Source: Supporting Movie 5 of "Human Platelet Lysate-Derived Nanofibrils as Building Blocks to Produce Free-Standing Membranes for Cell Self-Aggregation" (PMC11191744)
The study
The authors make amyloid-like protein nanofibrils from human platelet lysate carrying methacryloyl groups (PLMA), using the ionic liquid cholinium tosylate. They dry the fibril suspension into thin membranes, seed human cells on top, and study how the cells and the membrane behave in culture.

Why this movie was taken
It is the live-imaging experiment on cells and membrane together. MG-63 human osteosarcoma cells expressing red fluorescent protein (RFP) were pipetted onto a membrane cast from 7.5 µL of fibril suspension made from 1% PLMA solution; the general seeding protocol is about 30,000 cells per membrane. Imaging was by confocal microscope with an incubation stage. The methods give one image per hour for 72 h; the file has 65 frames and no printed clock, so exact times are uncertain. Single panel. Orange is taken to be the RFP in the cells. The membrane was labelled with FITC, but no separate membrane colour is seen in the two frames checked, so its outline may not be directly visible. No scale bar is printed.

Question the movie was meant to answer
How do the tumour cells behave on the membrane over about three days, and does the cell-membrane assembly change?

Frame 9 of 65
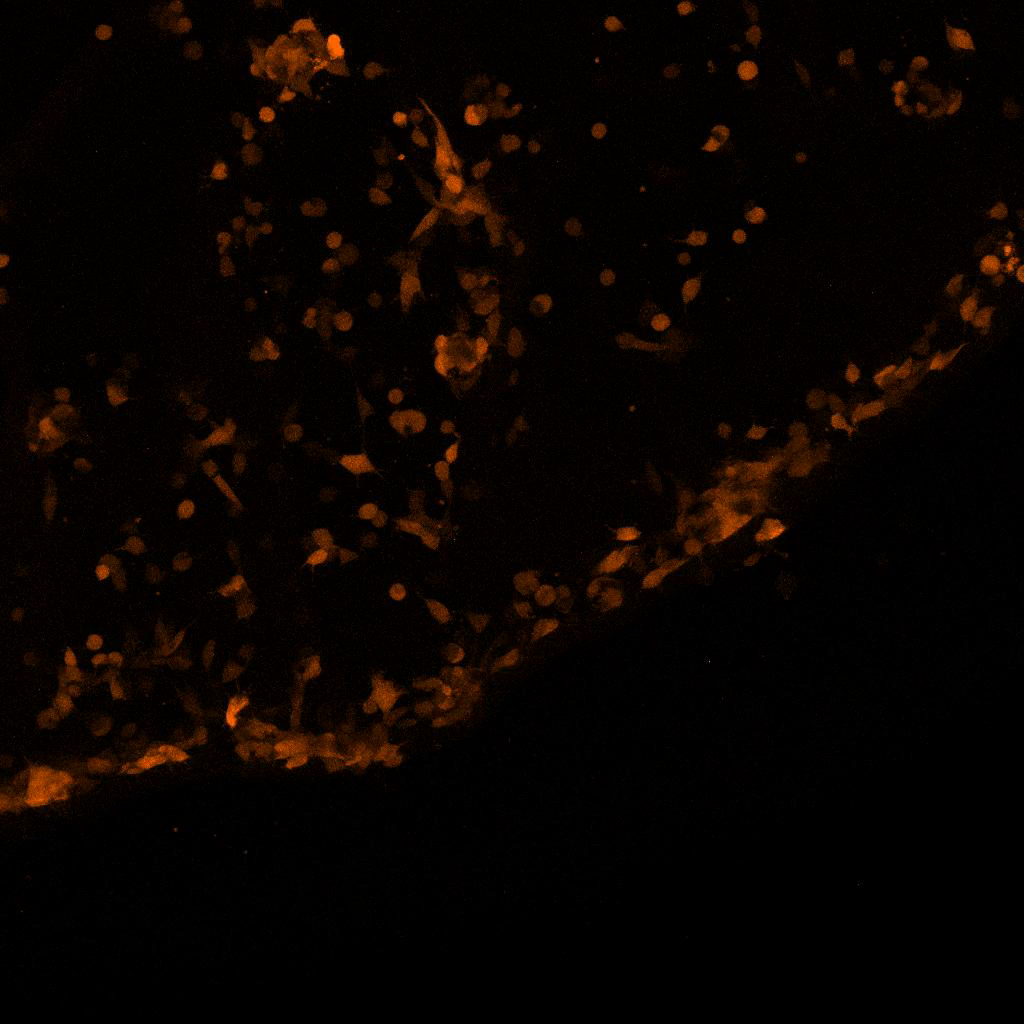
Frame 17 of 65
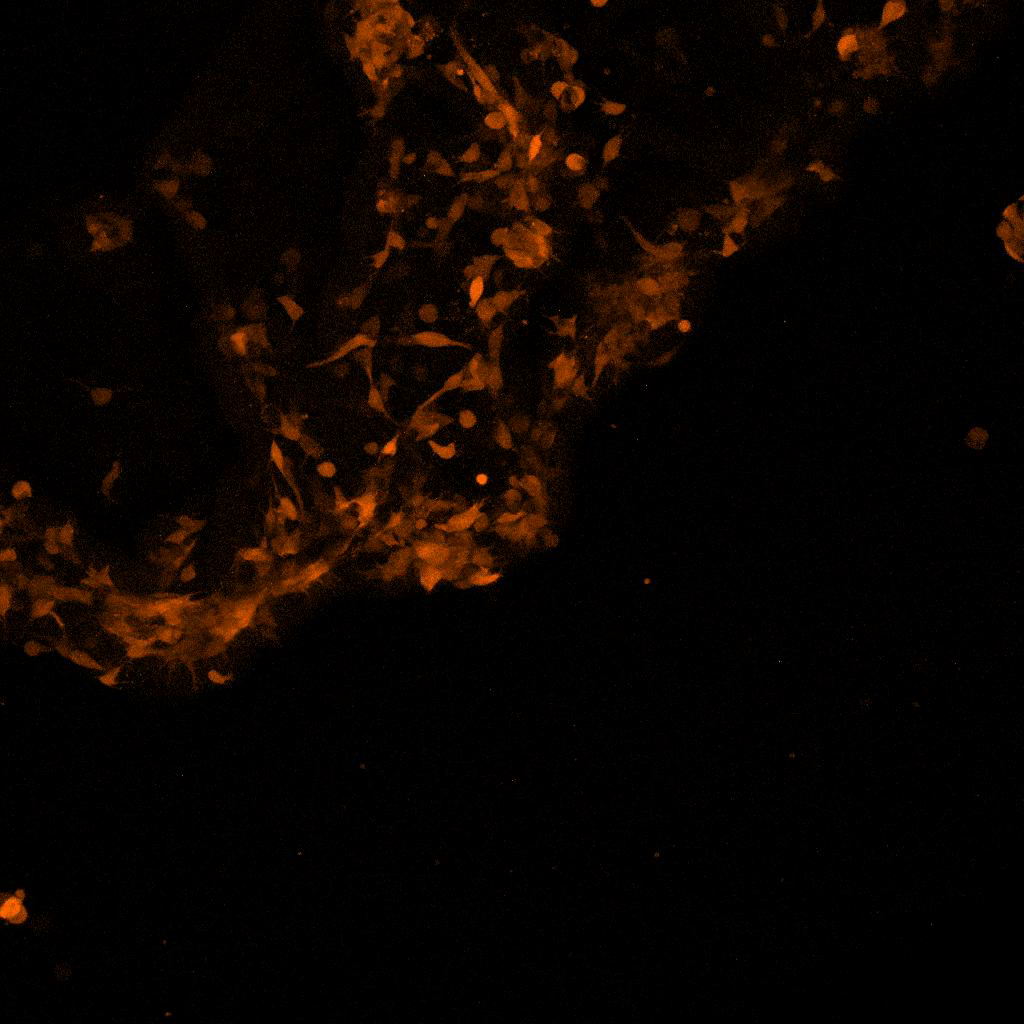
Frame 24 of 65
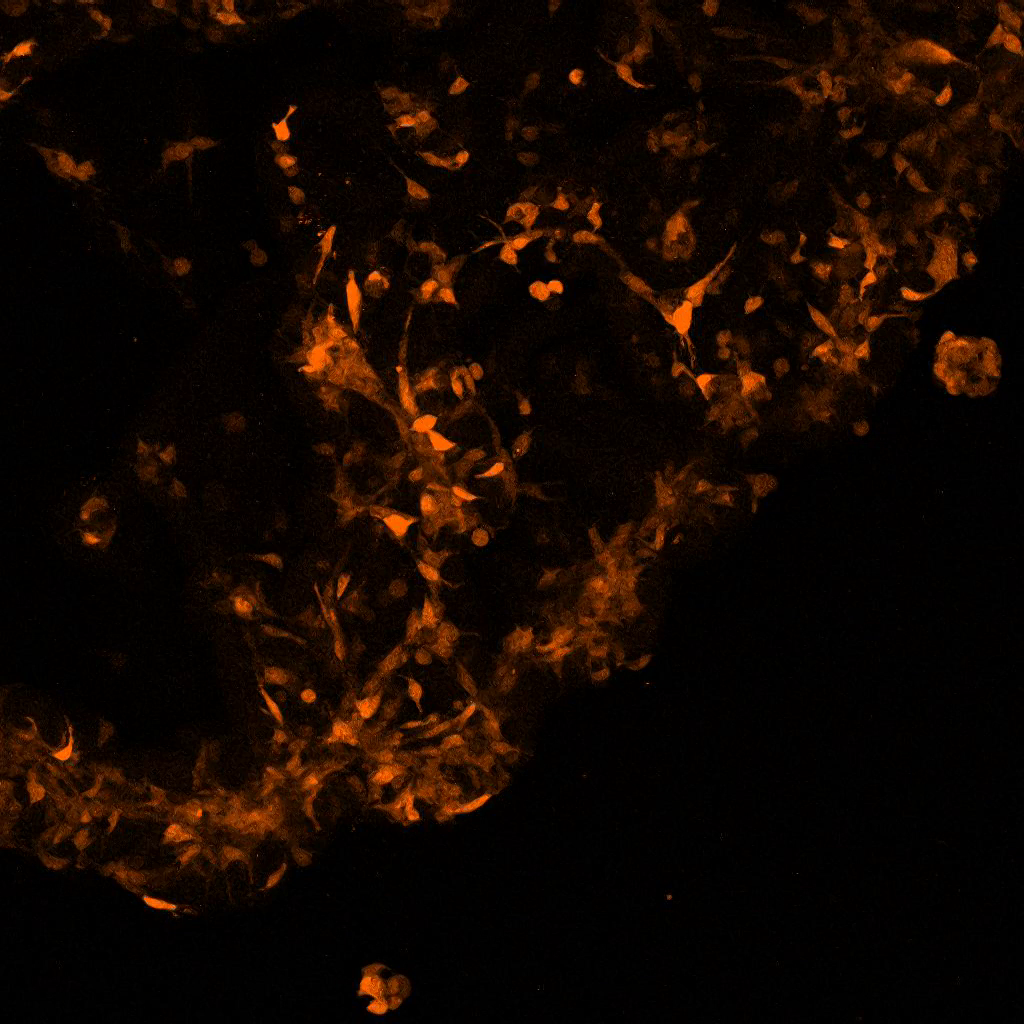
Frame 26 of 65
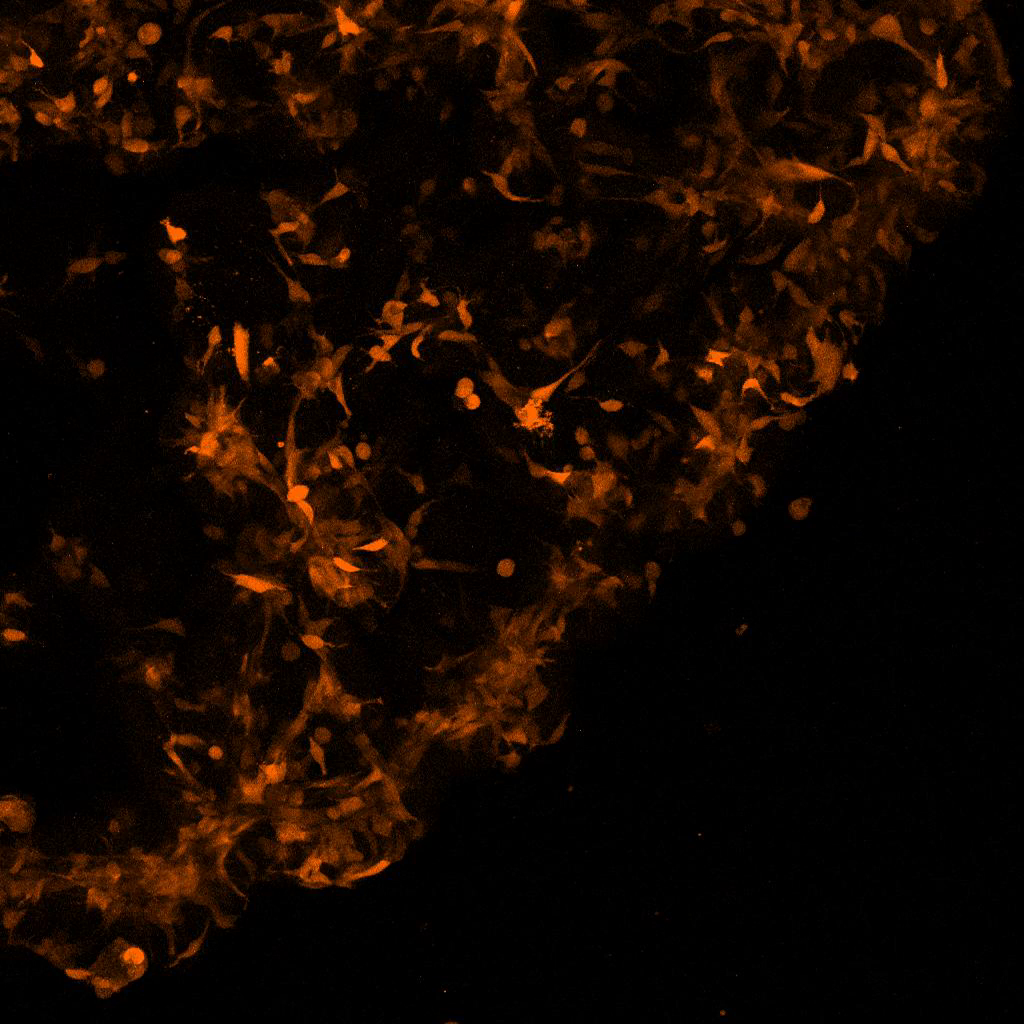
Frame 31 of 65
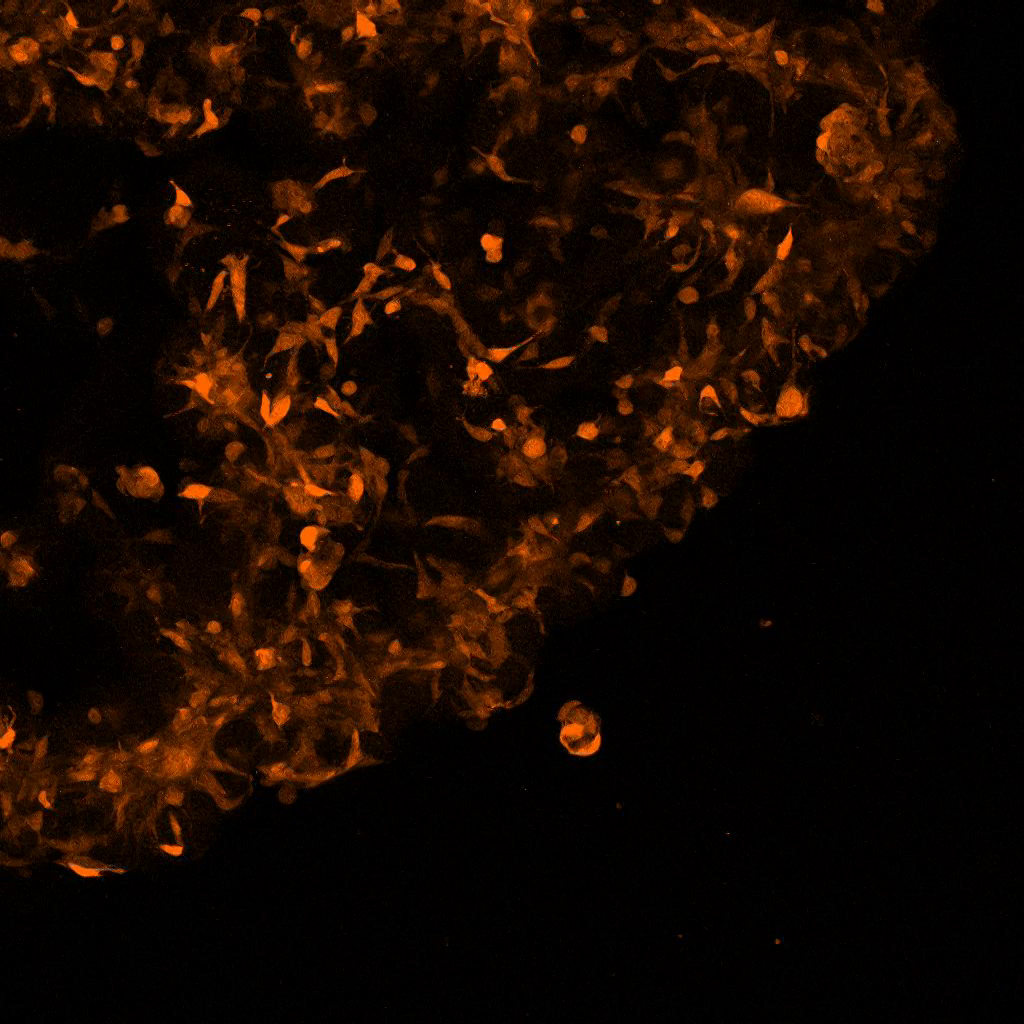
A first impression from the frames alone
MG-63 cells turn a flat fibril membrane into a compact, folded, three-dimensional body, with compaction starting as the cells spread. Seen: the margin stays smooth while cells are spheres, then retreats as cells become angular from about frame 4. A faint membrane glow retreats with it and creases. Landmark spacing falls to roughly 30% of its start (earlier chained measurement), and the shortening per frame drops from about 3% to about 1%. Inference: cells gather the fibril mat by integrin-actomyosin traction, and the slowing could be fibril densification, fold jamming or a limit on cell force. Cells compacting collagen or fibrin gels is well known; doing so on a dried amyloid-like fibril mat, while folding its rim, is less expected because amyloid-like fibrils are usually thought of as stiff.

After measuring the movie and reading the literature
Bone tumour cells crumple a fibril sheet
In one filmed sample, bone tumour cells on a thin protein-fibril sheet gather it into a folded lump, with landmark spacing falling to roughly a quarter to two fifths over about three days, which is the result the paper itself reports.

Two tests are missing and cannot be run here: a filmed cell-free membrane, and the same film with myosin or actin blocked. The source text contains no inhibitor experiment, and none of the 4 other movies shows cells. Everything measured comes from one field of one membrane.

Within that limit the observation is real. Round MG-63 cells first lie on a smooth-edged sheet whose weak glow shows between them. In the first 3 intervals nothing contracts (0 of 3), although one of these pairs is nearly the same image. Elongated objects then rise from 12% at frame 3 to 26% at frame 5, and from 4>5 on 61 of 61 intervals contract. Locally, 557 of 658 tile-intervals contract, so it is widespread but uneven. Spacing falls to 0.51 at frame 24 and 0.27 at frame 65. The size has some uncertainty: reframed intervals shorten more than others, and counting all 12 of them as zero gives 0.385; leaving them out, 49 of 49 still contract. An independent scale search mostly agreed but failed over 10>16. The rate rises from 3.0% to 4.6% per frame before falling to 1.2-1.6%. By eye the paper's 24 h and 48 h panels resemble frames near 22 and 42-46, so the slowing is unlikely to be a timing artefact.

Cell-driven folding explains this best. In FITC images of the same experiment the membrane is flat at 0 h and folded at 24, 48 and 72 h. Cell-free membranes stay wide at days 3, 7 and 14, though these stills cannot exclude slight shrinkage. Integrin-actomyosin traction is inferred, not tested. Folding rather than densification is favoured but not measured, so 27% spacing is not 27% fibril-scale strain.

Stiffness is a weak ground for surprise: the sheet is about 6 um thick, thin fibril loads were chosen for flexibility, and the paper reports less folding by stem cells on 2% membranes.

The finding is the source paper's own. Its text and Fig 4A state contractile forces and folding from the periphery; Fig 5D plots falling area; S5, S7 and S8 show the course to day 14. The nearest other paper I opened, Cell Origami, already has cell traction folding thin plates. What is left is a lag-peak-slowing curve from one sample, descriptive and of low interest.

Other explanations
1. Passive shrinkage or curling after rehydration (about 5%). For: dried membrane is seeded wet, and about 37% of its protein is released by day 1 (Fig 3E). Against: 0 of 3 intervals contract before spreading; cell-free membranes stay wide.
2. Cells crawl together on a still membrane (under 3%). For: tracking follows RFP cells. Against: the glow edge retreats and creases; FITC folds.
3. Stage, zoom or focus artefact (under 2% for existence; it may affect the size). For: reframed intervals shorten more, though five of 12 lie in the fast early phase. Against: 49 of 49 other intervals contract.
4. In-plane densification as the main process (about 15-20%). For: smooth fall in spacing. Against: FITC folds. Needs beads or z-stacks.

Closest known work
PMC11191744 (source, opened): nearest; same movie, conclusion and named mechanism. Only the frame-by-frame rate is left over.
PMC3521028 (Cell Origami 2012, opened, passages): cell traction folds detached parylene microplates into 3D structures; designed plates, not a continuous protein-fibril sheet.
PMC7537788 and PMC6702460 (abstract openings only): kinetics and platform for cell-driven collagen gel contraction; cells in or on gels, not on a thin fibril sheet.
PMC10037951 (abstract opening only): amyloid fibrils called intrinsically brittle; no cell folding in what I read.

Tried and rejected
Raw margin position: rejected, reframing and failed edge detection. Area above threshold: rejected, follows brightness and framing. Two runs gave no result (a check error, a check no output) and were redone. Whole-size check: circle fit at frame 1 gives radius about 1.9 mm, area 10.9 million square um (taking the frame as 1.01 mm from the Fig 4B bar). With 0.27 scale the predicted final area, 0.8 million, matches Fig 5D day 3, but day 1 predicts about 3.0 million against 1.8 plotted, and the 0.385 bound would give 1.6 million; so it is only a rough check. Searches for cells folding amyloid films or nanofibre mats found nothing closer.

